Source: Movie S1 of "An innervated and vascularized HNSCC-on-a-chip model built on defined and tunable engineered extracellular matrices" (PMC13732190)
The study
The authors build a human organ-on-a-chip model of head and neck cancer, with tumour cells, a vessel-like channel and trigeminal innervation. For the innervation they turn human embryonic stem cells into trigeminal precursors in 2D, embed these in a defined hydrogel (hyaluronan, PEG, cRGD and laminin 521; the "eECM") and mature them there into 3D bioengineered trigeminal ganglia (hbTG), which contain neurons and glia.

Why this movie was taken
It is part of the characterisation of hbTG; no tumour cells are mentioned for this movie. The cells express the calcium indicator jGCaMP8f (brighter when calcium rises), delivered by AAV9 with the CAG promoter on day 34 in the eECM. The single greyscale panel sits in a black surround. The label at the top changes from "Vehicle" to "ATP 1 mM", giving the treatment. The label at the bottom says day 35 in eECM, whereas the caption says day 40. No clock or scale bar is visible in the frames seen, and the frame interval is not stated; many frames are repeats.

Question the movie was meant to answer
Does the calcium signal in hbTG differ between vehicle and 1 mM ATP, and if so, where and how?

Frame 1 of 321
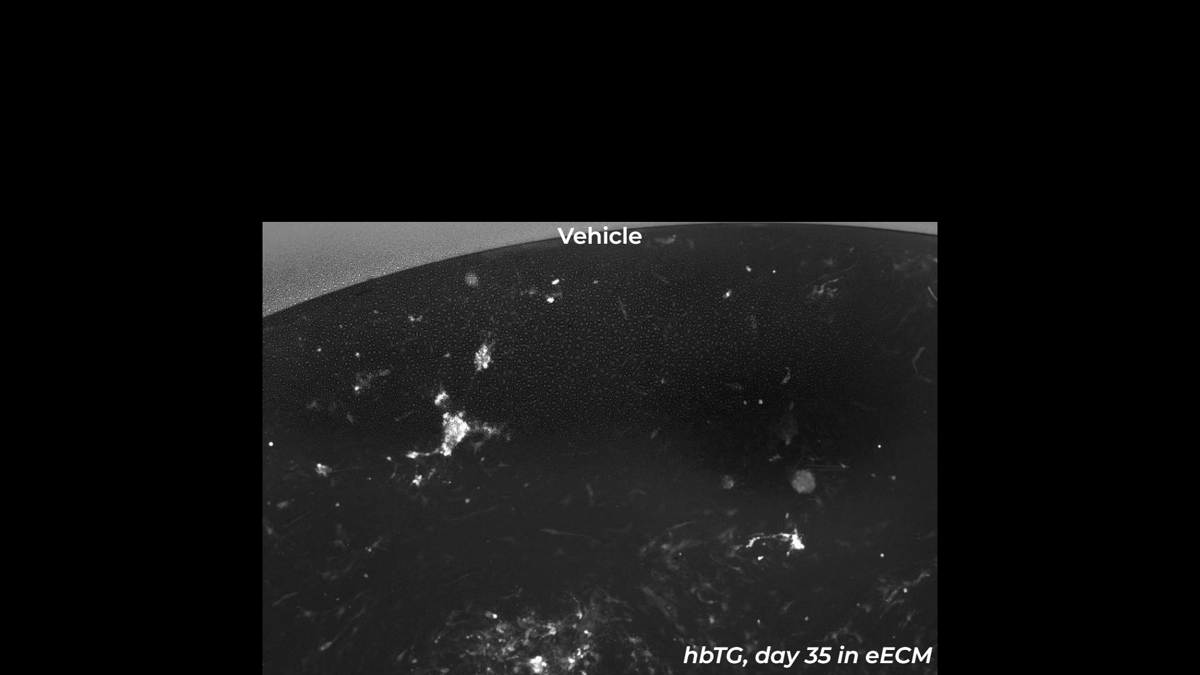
The hbTG is a human trigeminal ganglion model in which stem-cell-derived neurons and glia have matured together in a soft, laminin-bearing hydrogel, whose curved margin probably crosses the top of the field. The cells are unevenly distributed: dense clusters, one sending out a long beaded process that looks like a neurite, lie among compact round aggregates and scattered, faint spindle-shaped cells that could be glia or other non-neuronal cells. Because CAG is active in most cell types, jGCaMP8f can report from neurons and glia alike, so shape only suggests identity.

In native trigeminal ganglia, ATP released by damaged or active cells opens P2X channels, notably P2X3 on sensory neurons, admitting calcium, while P2Y receptors on satellite glia release calcium from internal stores. The experiment asks whether these cells have such purinergic responses; 1 mM is a strong dose that would not separate the receptor types.

Under vehicle, the brightest signal sits in a few clusters and the neurite-bearing cell, while most spindle cells are dim. This does not yet show activity: bright cells may have high resting calcium, more AAV-delivered indicator or poor health, or simply be stacked. Only changes over time can distinguish firing from steady indicator brightness.

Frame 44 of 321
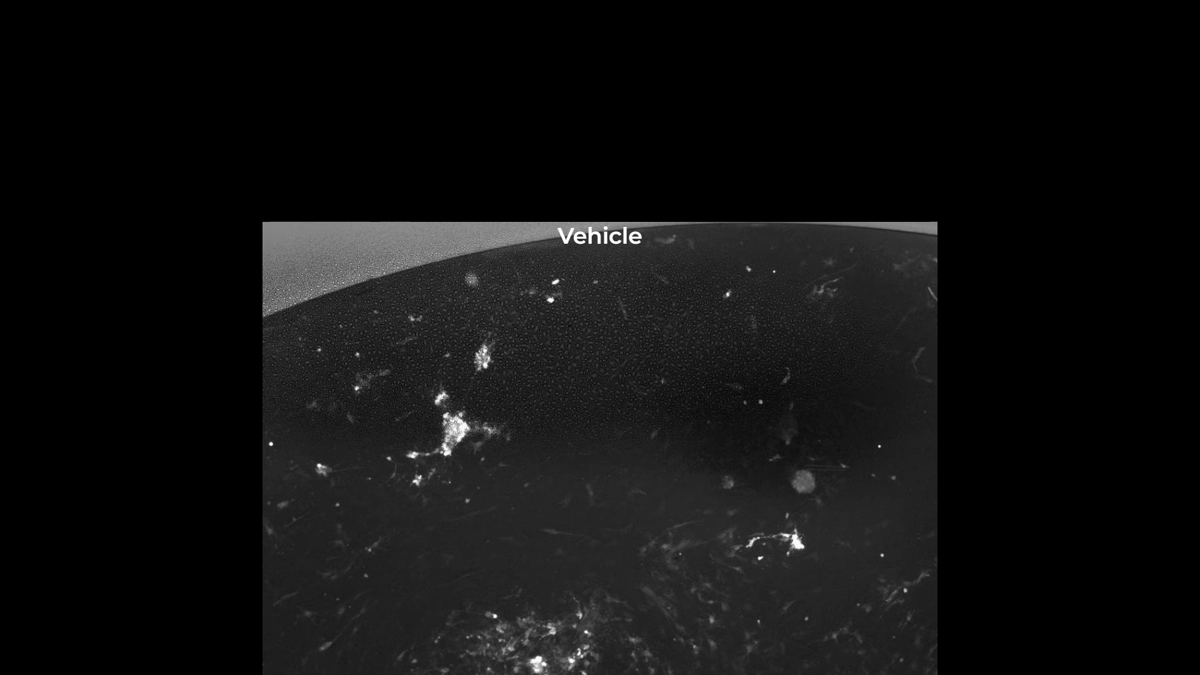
Under vehicle, single cells in the hbTG already signal on their own, while the tissue as a whole stays at its calcium baseline. A spindle cell between the upper left clusters brightens and fades repeatedly, with clear peaks at frames 18, 31 and 44, so its rise now is one turn of a calcium oscillation. At the right margin a thin process flashes at frames 1, 10 and 44, and the tip of an angular process below it brightens severalfold at about frame 35 and has faded by the end. Regular repeats in one cell usually mean that stores release calcium, pumps refill them and release starts again; rhythmic entry could look the same.

Neighbouring cells do not follow, so this is cell-by-cell activity rather than coordinated signalling. The dense clusters, the round aggregates and the cell with the beaded neurite keep almost the same jGCaMP8f signal, which therefore probably reflects indicator load, stacked cells or steadily high calcium. A new image appears only about every four movie frames, so brief spikes could be missed. The baseline is quiet as a tissue but not silent cell by cell.

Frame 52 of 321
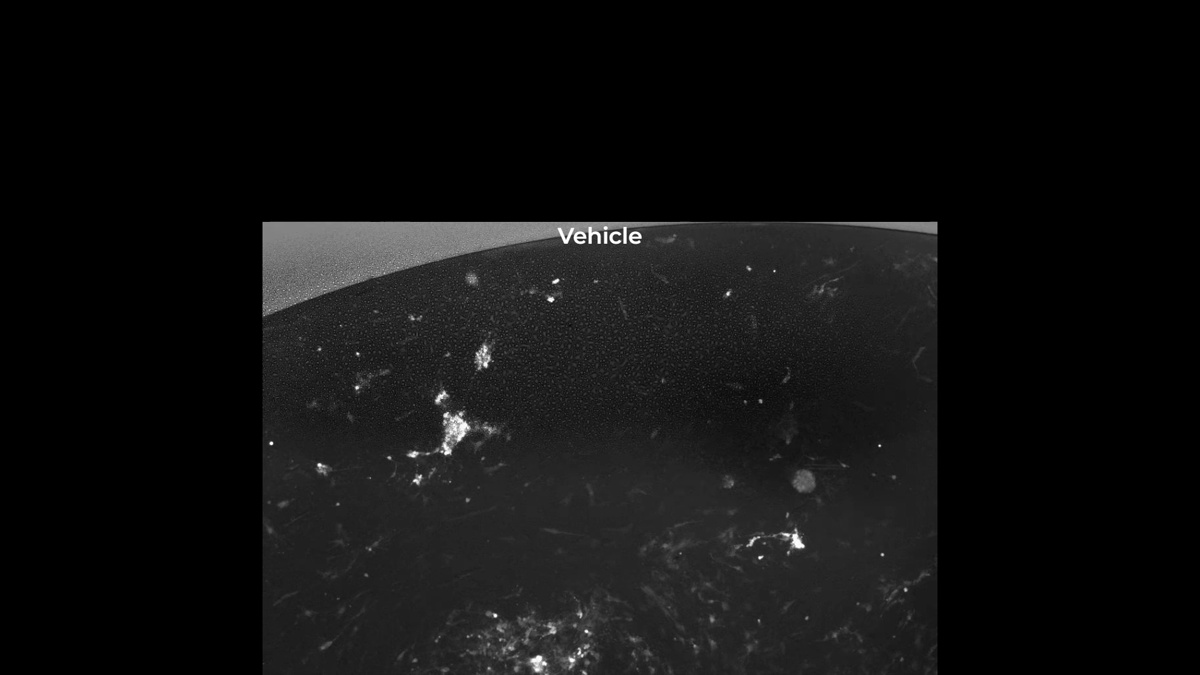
The hbTG as a whole stays at its calcium baseline under vehicle, but the thin process at the upper right margin is in the falling phase of a calcium transient. Its jGCaMP8f signal is high at the start, has dropped by about two thirds at the next new image and is faint by the end, while the tissue around it stays steady; it had flashed twice before. Pumps and exchangers are probably clearing calcium from the cytosol. The oscillating spindle cell between the upper left clusters also falls back to its trough, and another thin cell just to the right of the large upper left cluster appears at the end of the interval.

The sample shifts very slightly here, so small edge changes on bright cells mean nothing, but these three changes are too large and too local for that. Shape cannot tell whether the cells are glial, other non-neuronal cells or pieces of neurite. The dense clusters, round aggregates and neurite-bearing cell do not follow, so nothing spreads. The vehicle baseline is quiet but not silent, and single flickering cells after ATP should not be counted as responses.

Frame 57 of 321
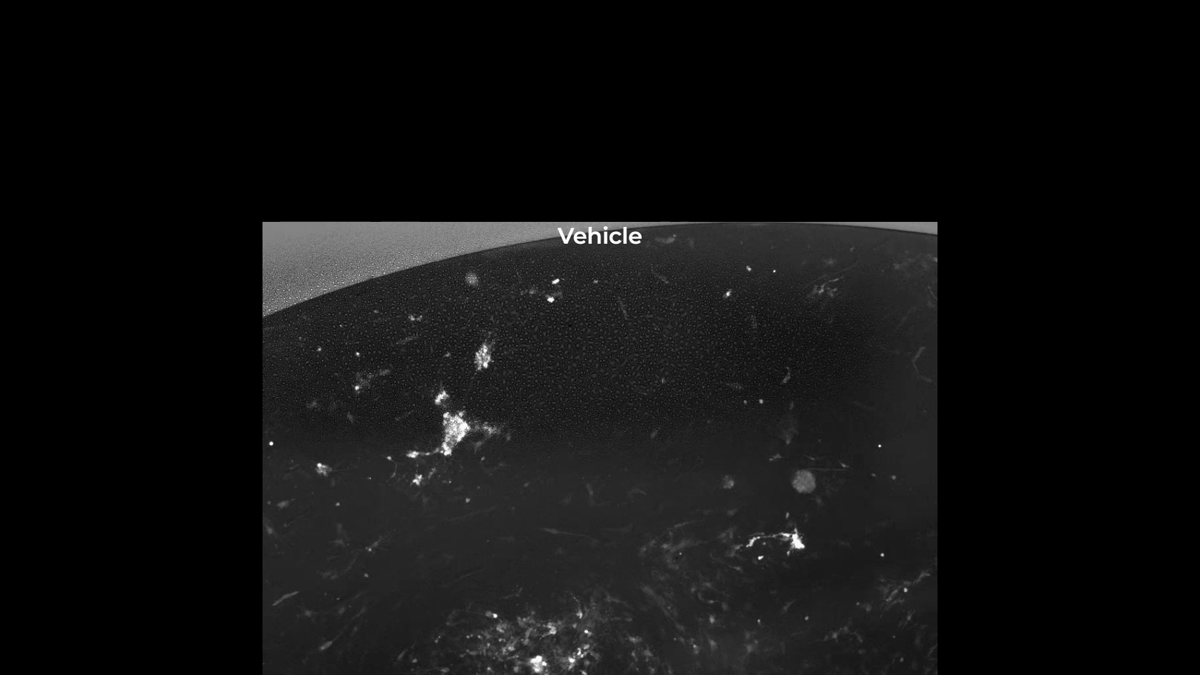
Separate spindle-shaped cells in the hbTG are raising their calcium, while the tissue as a whole stays at baseline under vehicle. A thin cell at the lower left margin, flat until now, becomes clearly brighter by the end. The spindle cell between the upper left clusters rises again about 13 frames after its last peak, so it is keeping its own rhythm, while the thin cell right of the large upper left cluster has already faded. The cells lie far apart, and no signal travels between them, so local calcium release or entry in each cell is more likely than a wave through the network.

The dense clusters, round aggregates and neurite-bearing cell keep a nearly constant jGCaMP8f signal. The background shading changes across the field and the sample is slightly displaced, which may mean that the bath is being disturbed, so the broad brightness change should not be read as calcium. For the lower left cell, which had been silent, such a disturbance could itself be the trigger, because many cells answer fluid movement with calcium; the rhythmic cell was active long before. The cause of the new rise therefore stays open.

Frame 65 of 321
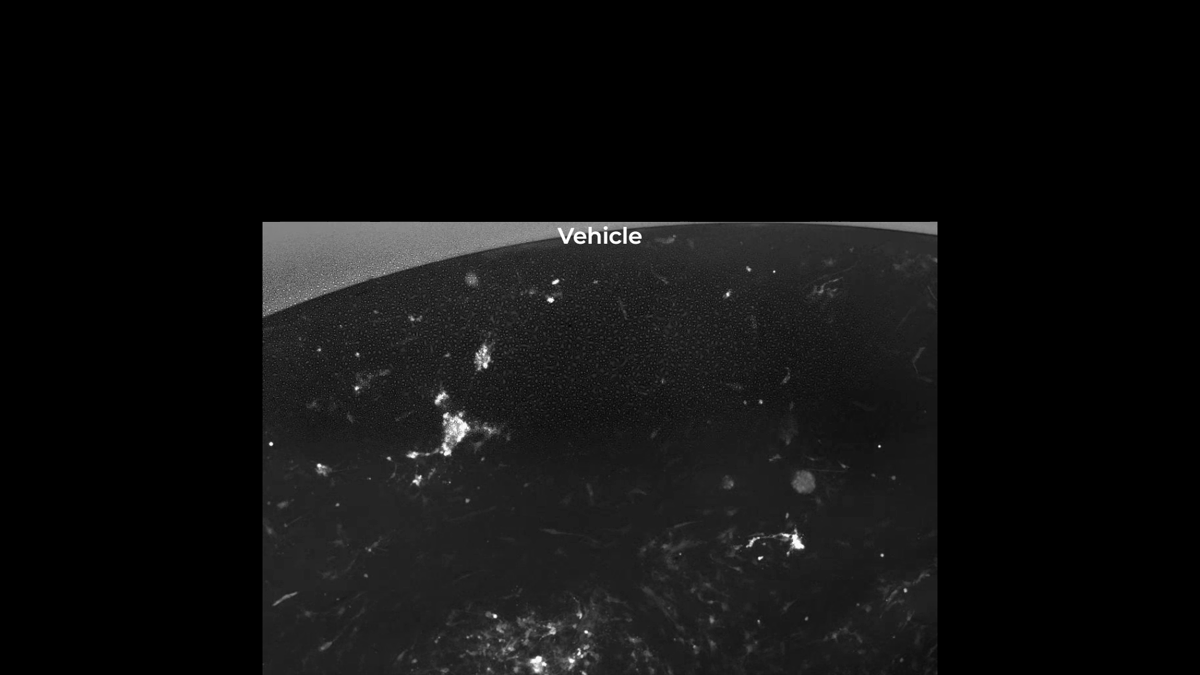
One spindle-shaped cell in the hbTG runs through a strong calcium transient under vehicle while others follow their own schedules. The thin cell at the lower left margin climbs to about three times its earlier rise by frame 61 and has already begun to fall at 65, so calcium clearance is overtaking release or entry. Meanwhile the spindle cell between the upper left clusters drops back into the trough of its oscillation. These opposite changes argue against a spreading wave and fit cell-by-cell signalling. A rise and fall lasting several images is longer than a single neuronal spike would usually give, but without a time scale glial or other non-neuronal signalling remains a guess.

The dense clusters, round aggregates and neurite-bearing cell hold steady. The sample returns to its earlier position, so small changes along bright cells and processes beside the clusters are displacement, not calcium. The broad darkening across the middle is a lasting background shift, not a tissue-wide fall in calcium. Together with the brief displacement, it could mark handling of the bath around this time, although no label or pipette shows that.

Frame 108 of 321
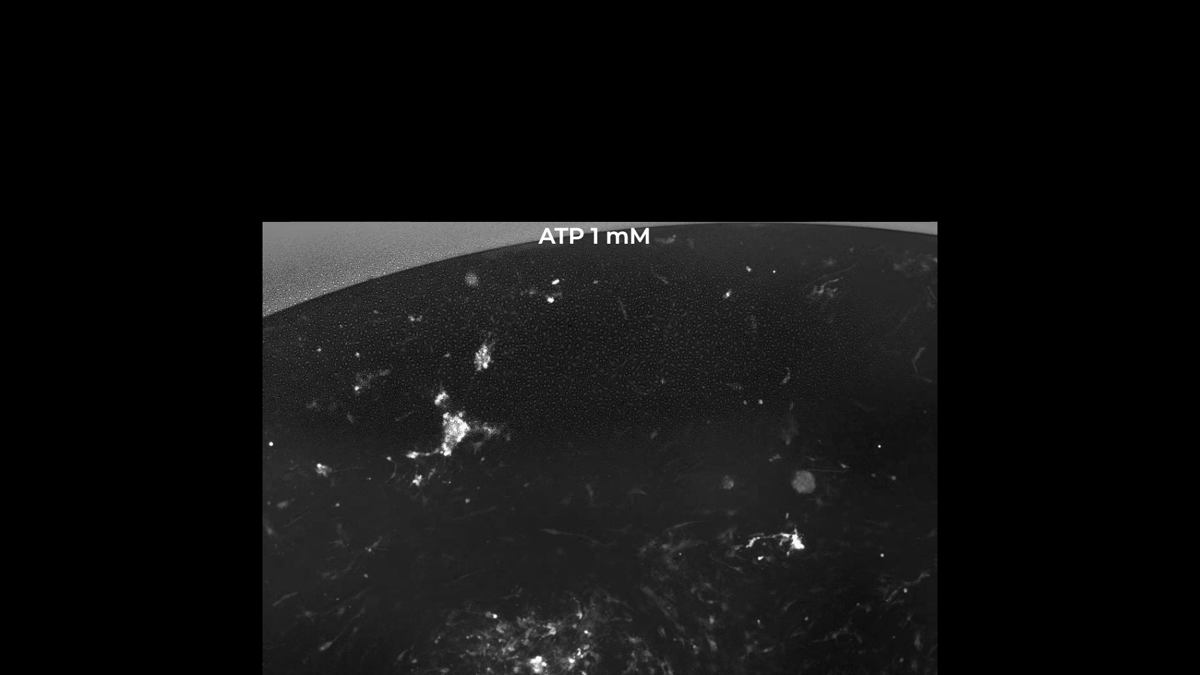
The hbTG begins its calcium response almost as soon as the label changes to ATP 1 mM at frame 72, but only in the tissue farthest to the lower right. A cell at that margin starts to gain jGCaMP8f signal by about frame 74 and more than doubles by 91. Spindle cells farther in, below the neurite-bearing cell, follow at about 87 to 95. By the end the first cells right of the large lower cluster are rising, together with a short process lying against the neurite-bearing cell and a round cell below it. The order fits ATP reaching the lower right first and moving inward. Native P2X receptors and P2Y-driven store release could both produce such rises.

The process beside the neurite-bearing cell jumps within one image; it may be a branch of that cell or belong to a neighbour. The earliest responders are already falling as the later ones join, probably through calcium clearance or receptor desensitization.

The large lower cluster, upper left clusters and round aggregates stay steady. The lower left spindle cell, already mostly recovered when the label changed, returns to baseline, so its earlier transient is not an ATP response. The rhythmic upper left cell keeps firing, with peaks at 70, 87 and 104, more widely spaced than before. A cell in the upper middle, silent under vehicle, begins to flash at about 95 and 104.

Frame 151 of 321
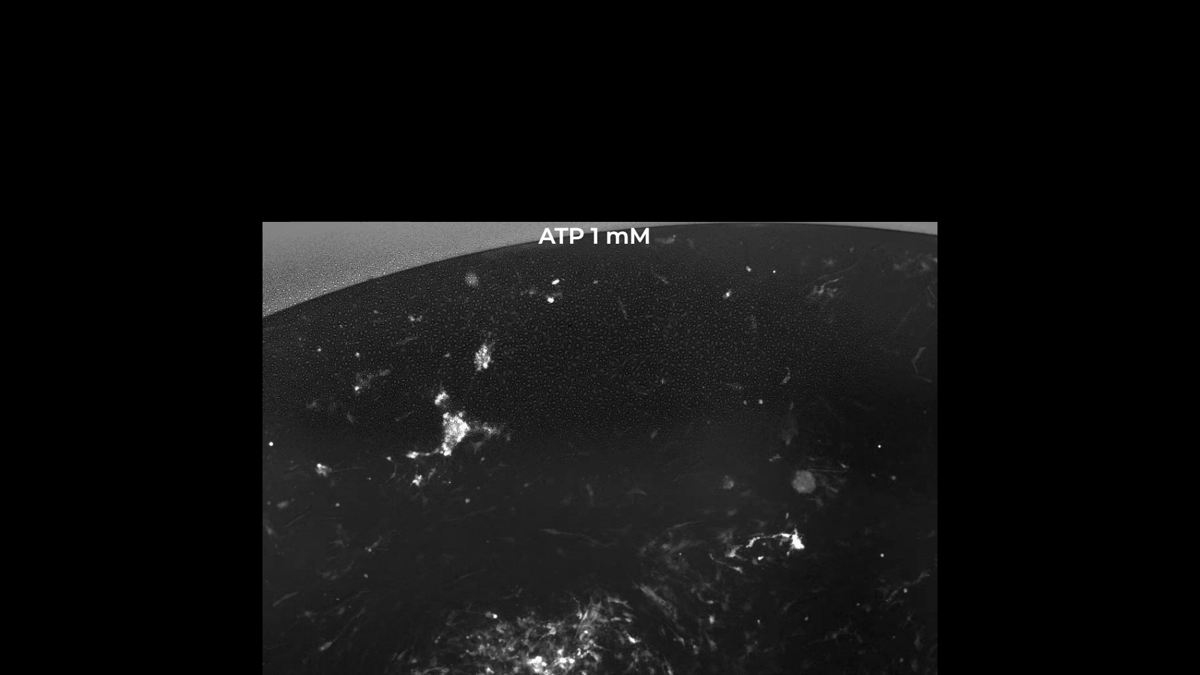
The calcium response to ATP now sweeps through the lower hbTG as a front moving from the lower right toward the left and upward. Spindle cells right of the large lower cluster rise first, at about frames 117 to 140. Fine processes beside the larger round aggregate follow at about 117 to 130, and cells at the far tip of the beaded neurite at about 121 to 142. The cluster's own right side then gains jGCaMP8f signal strongly from about 134, where elongated cells that were barely visible light up, and the first cells near its centre start by the end. Because onset depends on position and distant cells at the front rise together, ATP spreading through the gel is the simplest cause. Cells could also pass the signal on: in cultured astrocytes, waves use gap junctions near the source and diffusing ATP farther out (PMC5640625).

Most single cells rise over a few images and then decline, which fits P2Y-driven store release in glia or other non-neuronal cells, although P2X entry could contribute. The short process against the neurite-bearing cell has already returned to baseline; the cell body is too bright to reveal a modest rise.

The bright cores of the upper left clusters and the aggregate itself stay steady. A small cell with a beaded process just under the upper gel margin, silent until now, fires two sharp transients at about 117 and 134, well ahead of the front.

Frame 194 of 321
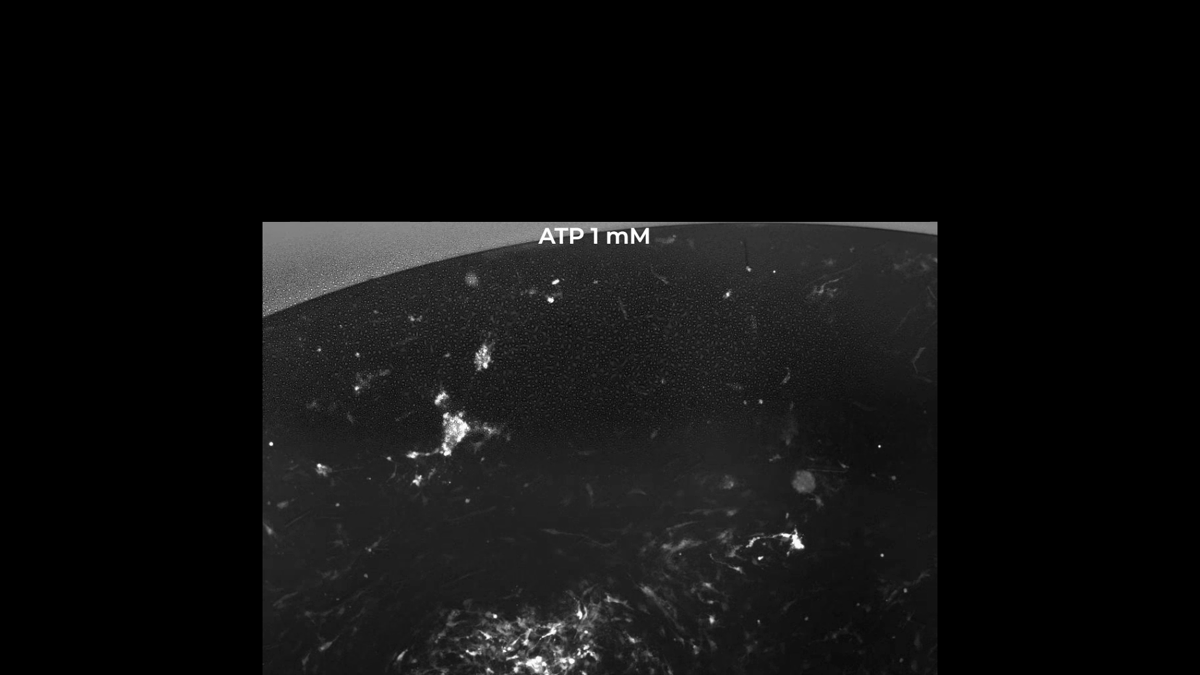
The front of the calcium response to ATP crosses the large lower cluster and reaches the lower left hbTG, and cells now occupy different phases of it. The cluster's right side, which rose first, peaks at about frame 170; its left half peaks at about 180, revealing a mesh of processes, and spindle cells toward the lower left margin begin to rise at about 185 to 200. Spindle cells between the cluster and the neurite tip also brighten, while the cell at the tip itself falls to about half its peak. The streak just beyond the cluster's right edge and the fine processes beside the larger aggregate partly fade.

This steady ordering from right to left supports ATP penetrating the gel from one side, with or without relay by released ATP or gap junctions; the movie cannot separate these. Fading cells are probably clearing calcium or desensitizing as others join, so the sustained regional signal is built from staggered single-cell transients. P2Y signalling in glia or other non-neuronal cells is still a reasonable reading: in cultured human fetal astrocytes ATP acts entirely through P2Y1 and P2Y2 receptors (PMC5601250). Some strongly responding cells lie near the cluster's bright centre, and their identity is unknown.

The upper left cluster cores remain steady. The small beaded cell under the upper gel margin fires again at about 172 and 185, and the upper middle cell keeps flashing, both as repeated transients rather than one slow rise.

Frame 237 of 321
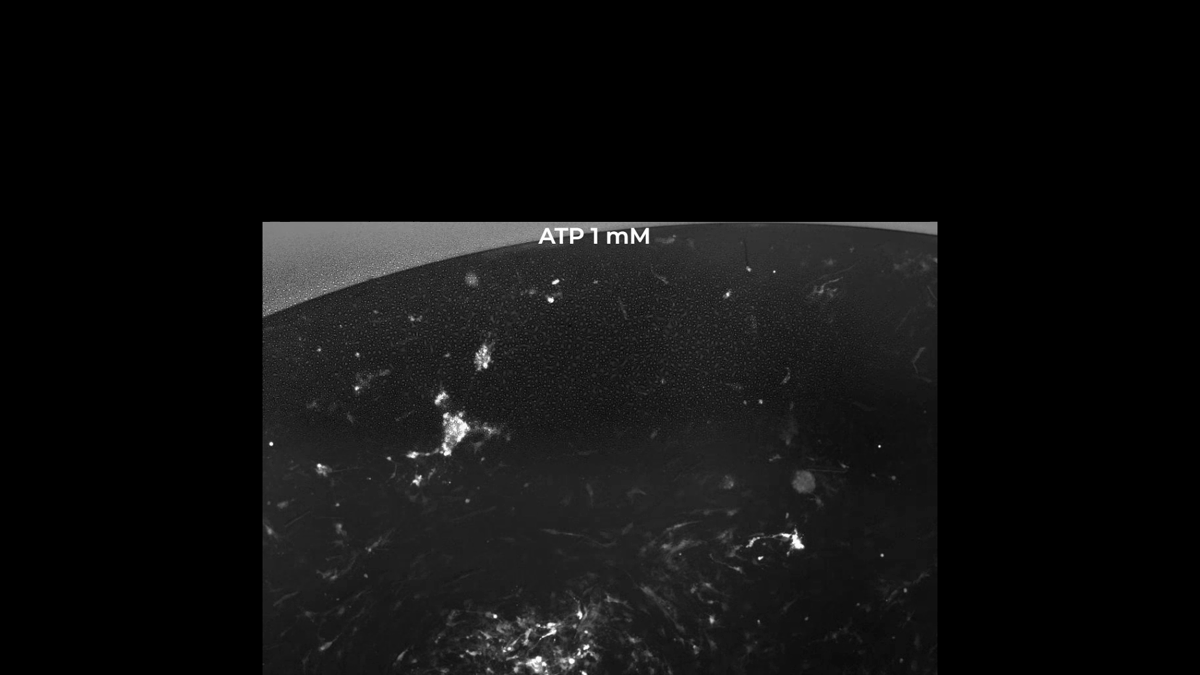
The lower hbTG is now recovering from its ATP response while cells farther out still join. In the large lower cluster the mesh of elongated cells loses jGCaMP8f signal across most of its extent, although one or two elongated cells inside it only now rise strongly. Pumps and exchangers are probably clearing calcium faster than it enters or leaves stores; receptor desensitization, store depletion or ATP breakdown could each tip that balance. A typical cell in the lower tissue stays above half of its peak for about 50 frames, so the regional signal outlasts any one of them.

Meanwhile, spindle cells between the cluster and the left margin brighten, one about fourfold, and a long thin process in the middle becomes slightly clearer. Part of the smaller round aggregate, or a cell lying on it, rises between frames 198 and 207 and has largely recovered by the end, so at least one aggregate site can respond. Around the neurite tip the earliest cells keep fading as a few neighbours rise. This opposite behaviour argues against simple bleaching or a global brightness shift, and extends the advance to the left and upward.

The upper left cluster cores show no clear response. The rhythmic cell beside them peaks weakly at about 198 and then falls silent, after intervals that had been lengthening. The small beaded cell under the upper gel margin fires about every 10 frames.

